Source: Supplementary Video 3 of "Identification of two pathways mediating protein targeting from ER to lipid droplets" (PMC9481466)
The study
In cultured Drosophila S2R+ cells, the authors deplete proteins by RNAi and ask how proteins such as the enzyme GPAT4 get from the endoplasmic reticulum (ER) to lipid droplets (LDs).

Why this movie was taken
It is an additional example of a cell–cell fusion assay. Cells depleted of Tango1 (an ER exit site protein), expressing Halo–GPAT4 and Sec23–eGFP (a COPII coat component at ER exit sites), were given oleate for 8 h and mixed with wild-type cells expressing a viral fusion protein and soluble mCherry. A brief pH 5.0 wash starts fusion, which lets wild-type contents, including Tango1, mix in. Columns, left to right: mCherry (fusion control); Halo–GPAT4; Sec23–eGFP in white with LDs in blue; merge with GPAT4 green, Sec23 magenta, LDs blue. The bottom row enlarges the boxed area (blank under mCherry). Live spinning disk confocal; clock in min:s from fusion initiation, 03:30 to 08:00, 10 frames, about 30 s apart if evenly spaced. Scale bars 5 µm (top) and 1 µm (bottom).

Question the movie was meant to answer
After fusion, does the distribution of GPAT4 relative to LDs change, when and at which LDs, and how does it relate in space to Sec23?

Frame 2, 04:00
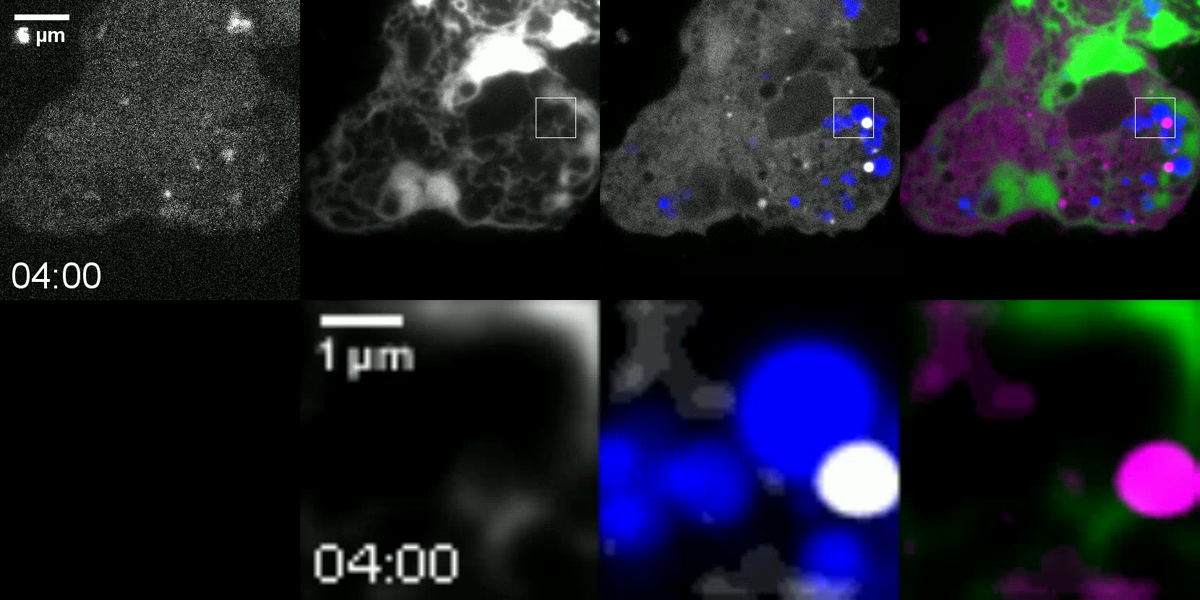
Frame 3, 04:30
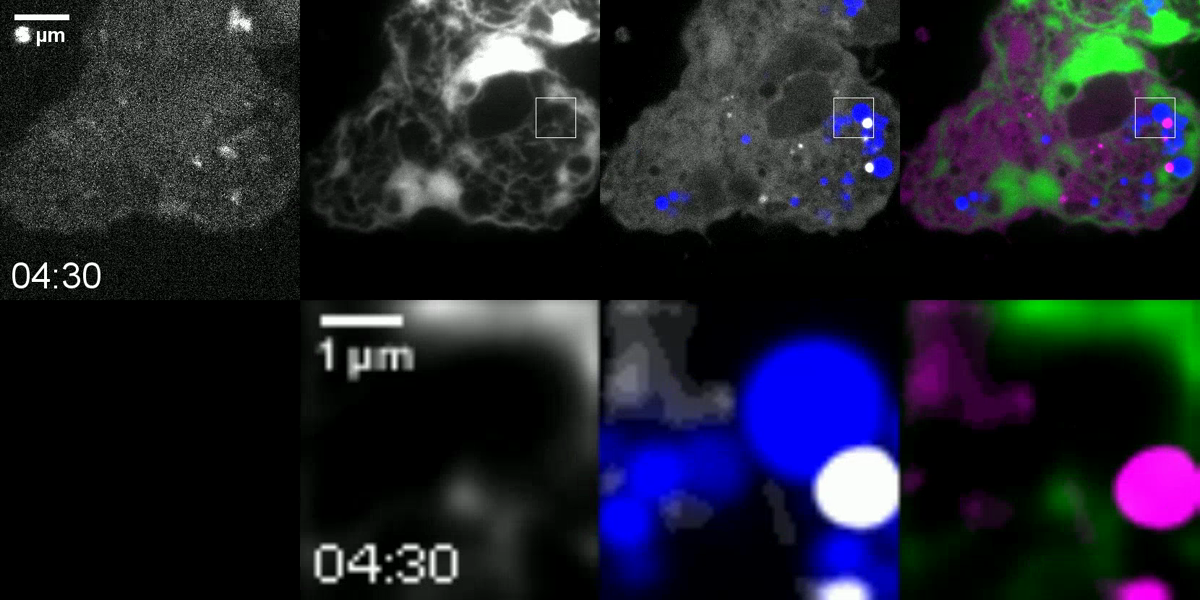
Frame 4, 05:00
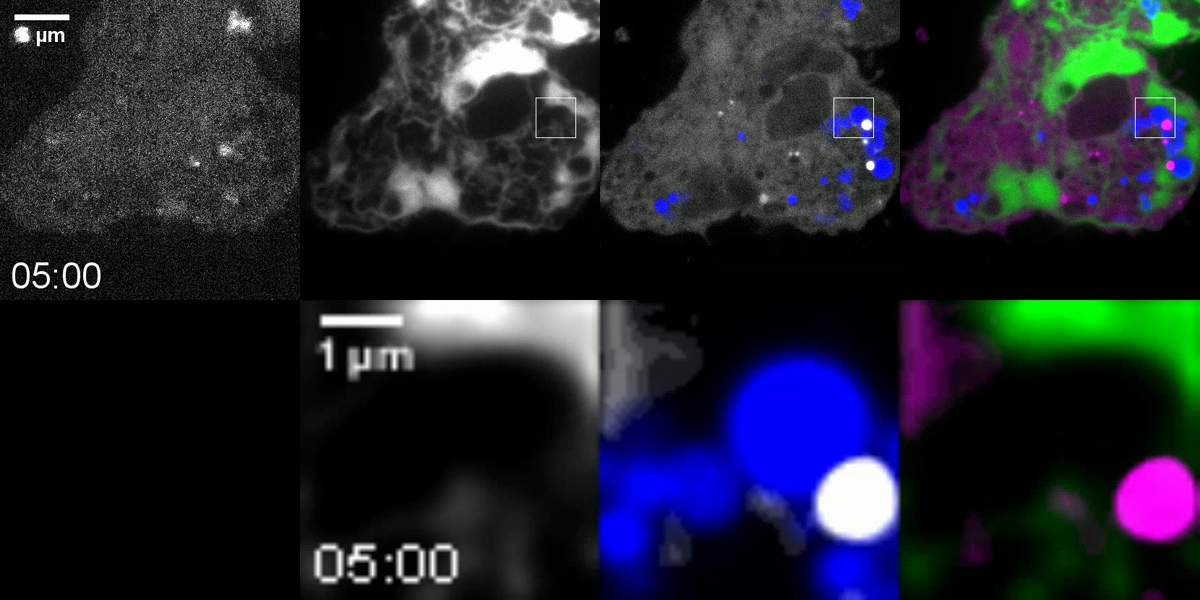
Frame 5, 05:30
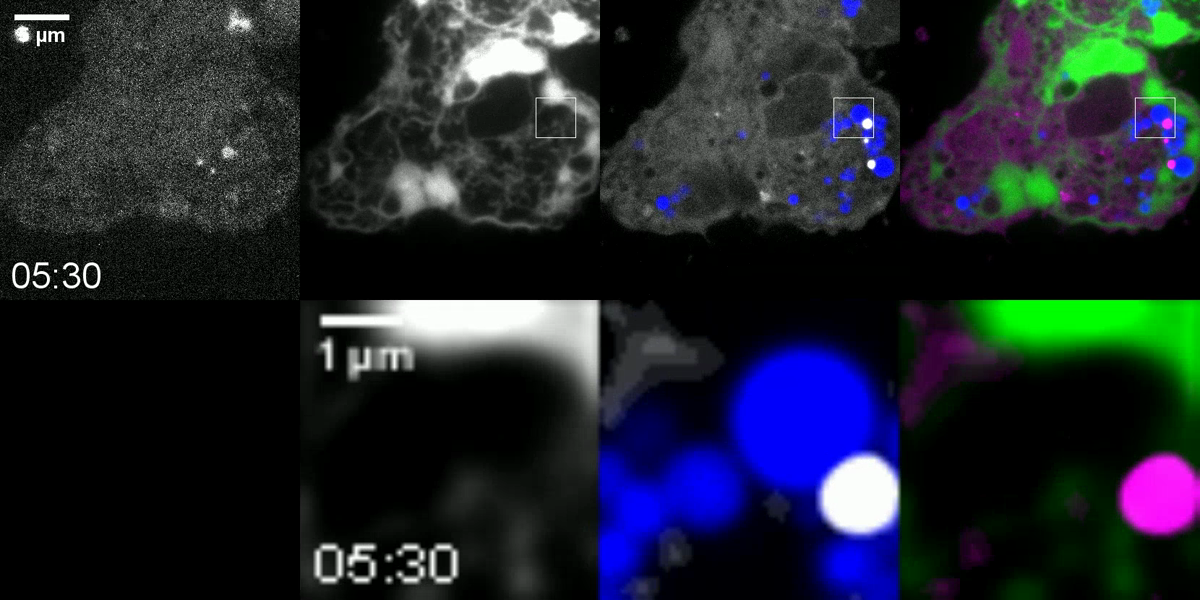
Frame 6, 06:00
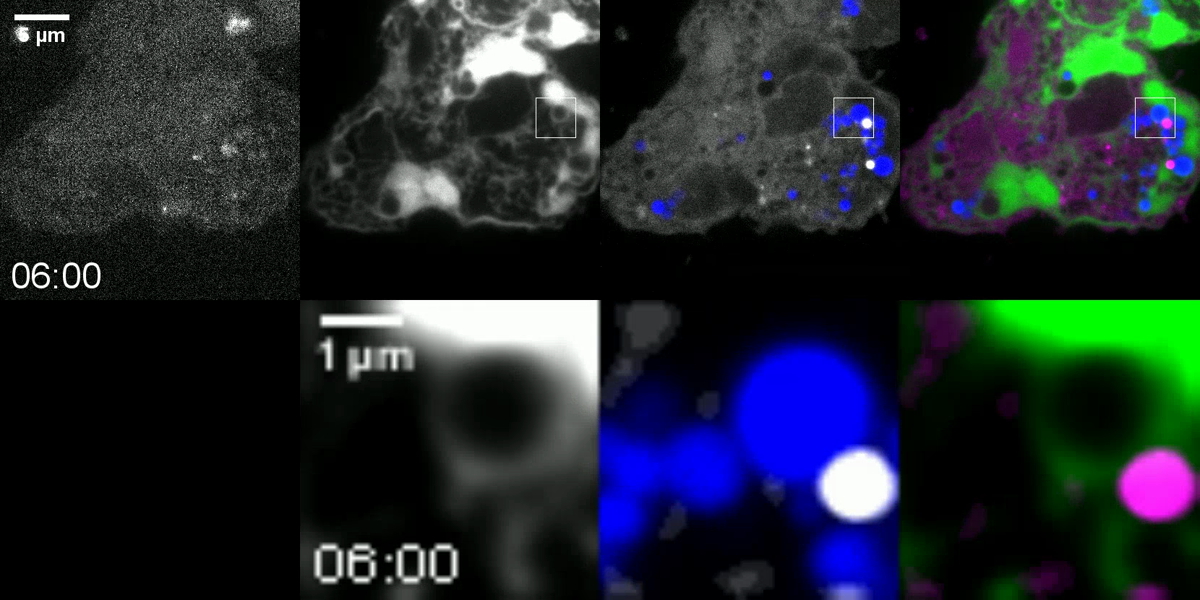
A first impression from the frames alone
A faint, recurrent Sec23 spot on the GPAT4 strand marks where the GPAT4 coat later tapers, making it a better candidate entry site than the large Sec23 body. Seen in the frames: the close-up merge shows a small, dim Sec23 spot near the GPAT4 strand in most or all frames from 04:00 to 06:30, including before any rim exists. At 06:00 and 06:30 the GPAT4 rim extends a tail toward this spot. At 07:30 the coat narrows to a point at it, and by 08:00 the spot is a bright punctum. A similar extension pointed from the large body at 03:30, so the structure may predate the whole loading event. Known: ordinary ER exit sites are small, usually submicrometre. Inference: the working exit site for this droplet may be this small one, with the 1 µm body a stalled or excess coat assembly. The spot is close to the diffuse Sec23 level in some frames, so it may not be one tracked object.

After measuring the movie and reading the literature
Faint second coat-protein spot beside a loading droplet
In one movie, a dim spot of the COPII coat protein Sec23 keeps its place beside one lipid droplet in 10 of 10 frames, but its brightness follows focus, and this movie cannot show whether GPAT4 enters the droplet there.

When Tango1 is returned to depleted cells, GPAT4 moves from the ER onto some lipid droplets. The paper links this to places marked by Sec23, a COPII coat protein. Here the featured droplet carries a 1 um Sec23 body; the first reader saw a fainter spot beside it and proposed that as the real doorway. The decisive tests, fast z-stacks, raw intensities and many droplets, cannot be run on this file.

What is seen: a Sec23 peak lies at 96-118 degrees around the droplet in 10 of 10 frames, including before loading. Up to 06:00 it is only one to three display steps above black, and 3 of 9 frames from 04:00 would not stand alone against random windows. Recurrence in one place makes noise unlikely; that it is one object is inferred.

Its brightening is doubtful. Brightness follows blur of the droplet and the large body (rho 0.89 for both, n = 10 frames), and still does after the time trend is removed (0.85). Against a simple focus drift, the other large Sec23 body in the cell stays compact late on, so the cluster would have to move locally in z, or the featured body may be dispersing. I favour a small site or lobe lying out of the mid-plane, at about 60%.

The doorway claim is not supported. At 06:00, when the rim first appears, GPAT4 has risen by 40-45 near the spot, much as in neighbouring sectors (38-48), and by up to 89 facing the dense ER, where blur contributes. By 06:30 there is a small excess near the spot (101-109 against 87-91), in the reader's favour, but a strand already lay there. The tail passes within 8 degrees of the spot in 2 of 5 frames and 20-31 degrees away in 3 of 5. Published GPAT4 mobility in human cells implies mixing over such a droplet in several seconds, so 30 s frames probably cannot reveal entry; this is inference across cell types.

Other droplets give weak hints: of two with a large body, one clearly loads and one does not, while a small droplet without an evident focus before 08:00 does. This fits the paper, where about 31% of loaded droplets lacked a focus. In Video 2 the faint extra spot lies away from the loaded droplet: 0 of 1 repeats.

The paper already reports GPAT4 strands meeting droplets at Sec23 puncta, citing this movie. What remains new is two coexisting Sec23 structures at one droplet, with no function shown.

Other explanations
1. The small spot is the working entry site, large body stalled (about 10%). FOR: a faint GPAT4 strand lies beside it from 04:00; from 06:00 to 06:30 rim GPAT4 rises slightly more near the spot (101-109 at 100-120 degrees) than at 50-90 degrees (87-91). AGAINST: in the first interval with a rim, 05:30 to 06:00, the rise at 100-120 degrees is 40-45, hardly different from 38-48 at 50-90 degrees and half of 82-89 on the dense-ER side. That side is contaminated by blur. The small later excess is what an overlying pre-existing strand would also give. 0 of 1 other movie repeats it.

2. Entry at or beside the large body (about 12%). FOR: it touches the droplet. AGAINST: no local excess in its sector; of 2 large-body droplets here, 1 clearly loads and 1 does not (rim 64 to 93, 1.45-fold, against 1.37-fold for mean GPAT4 in the cell view).

3. Entry from the dense ER or out of plane (about 13%). FOR: largest and earliest rise faces the dense ER; a second loaded droplet (rim 69 to 148) has no evident Sec23 focus until a small spot just outside it at 08:00 and abuts dense GPAT4 in 06:00-08:00. AGAINST: blur makes the same gradient.

4. Spot unrelated to the droplet, or noise (about 5%). FOR: 1 display step in 2 frames. AGAINST: 10 of 10 frames at one place.

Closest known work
Nearest: PMC9481466 (opened), the source: GPAT4 strands meet droplets at Sec23 puncta. What is left as new is only that, at 1 droplet, a small spot and a 1 um body coexist and that the strand lies nearer the small one; no function is shown.
PMC13278972 (passages opened): in human cells, LiveDrop molecules enter a droplet at similar subregions, via seipin-containing bridges; GPAT4 median D on droplets 0.078 um2/s. Same: localised entry. Differs: human cells, seipin, another cargo.
PMC13723486 (passages opened): Tango1 loss reduces ER exit site size and number in Drosophila fat body; this contrasts with the large Sec23-eGFP bodies here; no droplet loading in the passages read.
PMC6517409 (abstract only, not opened further): COPII subdomains within one mammalian ER exit site; no droplets in the abstract.

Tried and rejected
Noise: rejected by 10 of 10 recurrence, though 3 of 9 frames from 04:00 fail singly. GPAT4 bleed-through: unlikely, at 08:00 the spot reads 252 where GPAT4 is 77. Frame-wise rescaling: pooled histogram keeps steps of about 27. Global defocus: rejected, the second large body stays compact late; local movement remains. Time trend as the whole reason for the focus correlation: not enough, partial correlations stay 0.83-0.85 in size. First-entry test on the rim: shows the dense-ER side clearly, no excess at the spot at 06:00, a small one at 06:30. The last part of a check crashed and was rerun as a check. Video 2 repeat: failed.

